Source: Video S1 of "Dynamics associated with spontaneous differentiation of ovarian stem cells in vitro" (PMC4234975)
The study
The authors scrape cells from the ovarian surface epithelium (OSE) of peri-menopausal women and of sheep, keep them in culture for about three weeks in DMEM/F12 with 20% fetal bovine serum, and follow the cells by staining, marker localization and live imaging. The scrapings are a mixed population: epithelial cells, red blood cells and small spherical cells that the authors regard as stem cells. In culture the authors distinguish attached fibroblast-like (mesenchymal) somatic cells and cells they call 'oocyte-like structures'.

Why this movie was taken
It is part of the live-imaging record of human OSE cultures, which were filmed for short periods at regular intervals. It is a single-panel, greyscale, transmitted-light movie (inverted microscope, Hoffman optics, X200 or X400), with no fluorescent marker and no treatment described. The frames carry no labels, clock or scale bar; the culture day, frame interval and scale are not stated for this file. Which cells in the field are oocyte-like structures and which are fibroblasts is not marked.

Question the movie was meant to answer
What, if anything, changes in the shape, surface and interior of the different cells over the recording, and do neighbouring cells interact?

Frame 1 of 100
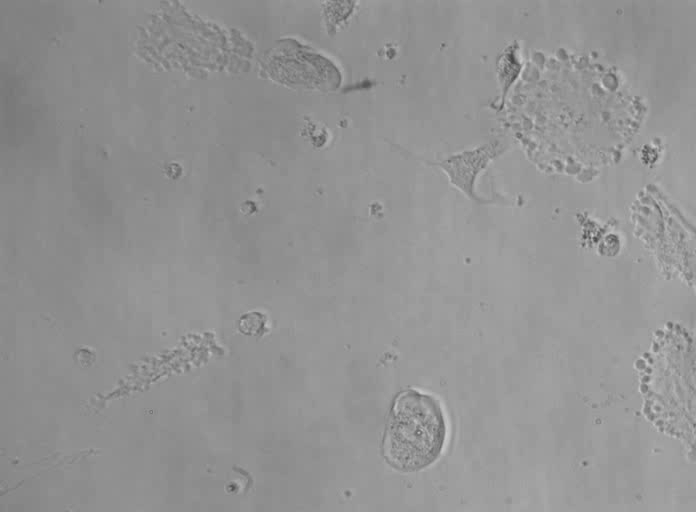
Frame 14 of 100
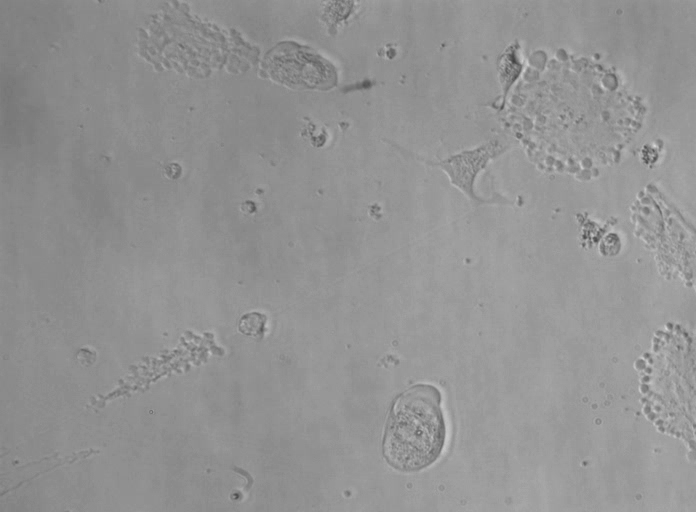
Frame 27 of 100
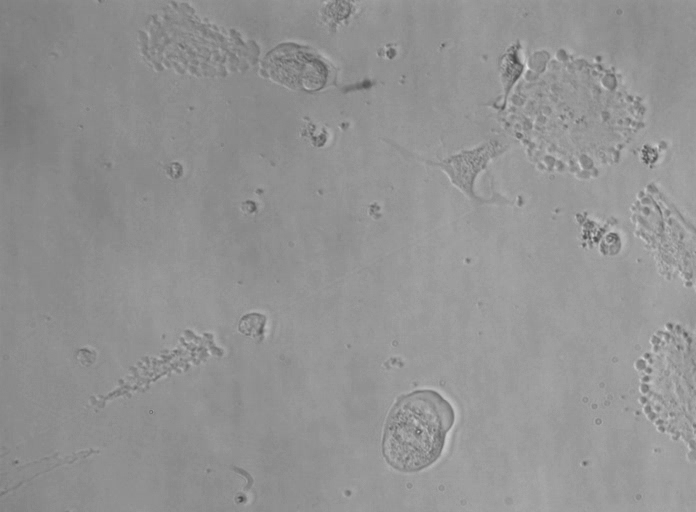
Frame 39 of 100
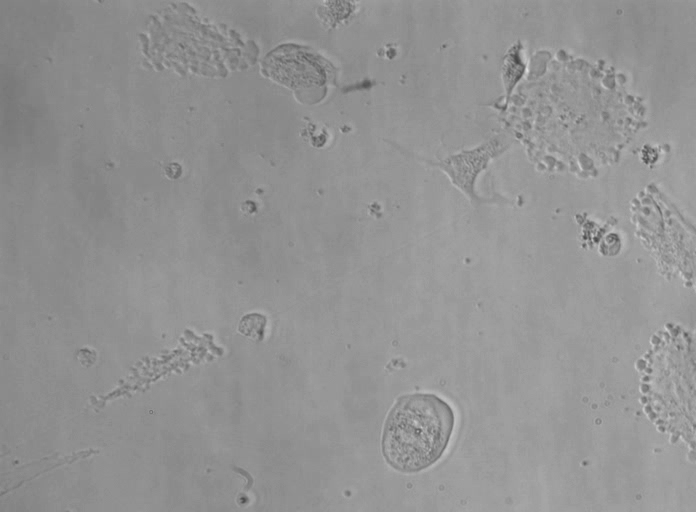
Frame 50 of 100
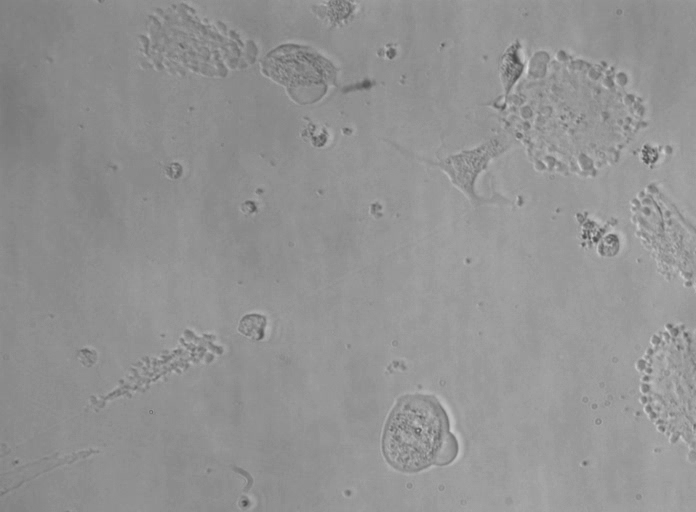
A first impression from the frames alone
One cell passes a clear lobe stepwise around about half its circumference (circus-type blebbing). Seen: a cap at one end moves down one flank (frames 1-34) and flattens (37-43). A second lobe opens further along (about 44-46), and a third opens at the opposite end as the second drains (about 80-100). Known: circus movements occur in dissociated embryonic cells and some blebbing cells, and need a contractile cortex and local membrane detachment. Inference: the ordered sites and repeated recovery suggest a cell controlling its cortex, not one bleb of a dying cell. This would be a dynamic basis for the shape changes of cells in these cultures that might otherwise be read as oocyte-like polarity or polar-body-like extrusion.

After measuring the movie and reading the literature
Clear surface bulge circles ovarian culture cells
In a culture scraped from the human ovary surface, two rounded cells in one movie pass a large clear bulge around part of their edge in one direction, and in the one cell where it could be tested the grainy interior does not turn with it, which looks like travelling surface blebs rather than streaming of the whole cell.

The decisive tests of mechanism and identity cannot be run on these files: there is no actin or membrane label, inhibitor, viability dye or germ-cell marker. What follows concerns movement only.

The observation holds. In the lower ovoid cell a large, granule-free lobe travels round the margin in one sense. Outline tracking puts it at 270 degrees (top) at the start, about 330 by frames 26-44, 18-30 (right) by frames 50-80 and about 85 (bottom) by the end, close to half the circumference. The largest backward step is 12 degrees. The first lobe slides and flattens; the second and third open as small bulges just ahead of their predecessors, which then drain. Drift and compression jumps do not explain this.

The upper cell does the same along its lower side, though its tracker failed in several frames, so that makes 2 of 2 rounded lobed cells. In Video S2 one larger cell sends a bulge round and begins a second cycle after about 165 frames; 6 of 7 frames I tested match at that lag and one does not. One granular attached cell there opens clear blebs in succession, while another of its blebs stays put.

The most useful test is the interior. In the lower cell the granular core stays within about one degree of its first orientation until frame 86, although a synthetic 20-degree turn is recovered. The core does rearrange, and the final frames could not be measured. In the S2 cell the same test was inconclusive, and its bulge contains granules. So 'travelling lobe, still core' is shown in one cell. It fits circus-type blebbing, a known behaviour; detachment and contraction are inferred. Nor does recovery prove health: neighbouring cells are beaded and blistered.

The source paper partly reports this. It describes clear cytoplasm gliding, clockwise or anticlockwise, changing the shape of oocyte-like structures, and reads it as streaming; it mentions blebbing for somatic cells, citing this movie. Since the cells are not labelled, the lower cell may be one of those. Figure 6E-G shows a clear lobe at successive edges of one cell, apparently anticlockwise, so no handedness is claimed.

Mouse fetal germ cells and freshly plated human stem cells show dynamic retracting blebs, so blebbing neither proves nor excludes a germ cell. I found no ordered circulation in the passages read. What is left as new is modest: measured one-way, stepwise lobe travel in this culture, and one cell in which whole-core rotation is excluded for most of the movie. Blebbistatin or ROCK inhibition with LifeAct, a viability dye and germ-cell markers on the same cells would decide the rest.

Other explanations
1) Cytoplasmic streaming of a developing oocyte (the authors' reading): about 5% for the lower cell, about 20% for the large S2 cell, whose interior test was inconclusive. For: clear cytoplasm does move, and granules rearrange. Against, lower cell: core rotation 0 to -1 deg and necked lobes of the outline. 2) Whole-cell rotation carrying a fixed lobe: under 2% for the lower cell. 3) Blebbing of a dying cell: about 30%, not exclusive of travelling blebs. For: neighbours are beaded or blistered, no viability dye. Against: lobes retract, and the S2 cell begins a second cycle. 4) Polar-body-like extrusion: under 2%; lobes 1 and 2 of the lower cell flatten or drain; lobe 3 is still out when the file ends. 5) Drift or codec artefact: under 1%. 6) Fixed handedness: not claimed. All 4 moving cells I saw in the 2 movies go clockwise as displayed, but the Figure 6E-G arrowheads step right, upper left, lower left, and the text says either direction occurs.

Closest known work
Nearest, opened: PMC4234975, same movie; reports moving clear cytoplasm and its direction, and blebbing of somatic cells, but reads the former as streaming. Left as new: measured one-way travel, replacement of one lobe by the next, and a core that does not rotate (1 cell). PMC13226715 (opened at passages): mouse fetal germ cells bleb around the mitosis-to-meiosis transition, at various regions of the surface, with ROCK-inhibitor tests. Same: retracting blebs. Differs: fetal mouse, no ordered circulation in the passages read; it also means blebbing by itself does not rule out a germ cell. PMC6414319 (opened at passages): freshly plated human embryonic stem cells bleb dynamically until they attach. Differs: no ordered travel in the passages read. PMC9337749, PMC3989058, PMC4632591, PMC10778383: opened, searched for circus or rotation terms, no relevant passage. PMC7817837, PMC5762918: search results only. Circus movements in dissociated embryonic cells are established knowledge; I found no open paper to cite for them.

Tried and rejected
Gradient-threshold segmentation merged debris and missed the upper cell's clear lobes; replaced by circular dynamic programming, which still failed on several upper-cell frames and on the S2 cell (missed the top bulge at frame 180). S2 period therefore comes from image self-similarity, where 1 of 7 frames disagreed. A first run of the angle script failed on a filter option and was redone. The S2 core rotation test gave -2 to +2 deg per 10 frames at correlation 0.56-0.78 with mixed signs: inconclusive. Core rotation was not run on the upper or granular S2 cells. The -22 deg reading at frame 100 of the lower cell was not relied on (correlation 0.31), but it means late rotation is not excluded. A common handedness was dropped. A looped S2 file was checked: sampled frames over 50 apart never match closer than 1.77 grey levels. The many small blebs of the blistered cells in the main movie were not tracked.

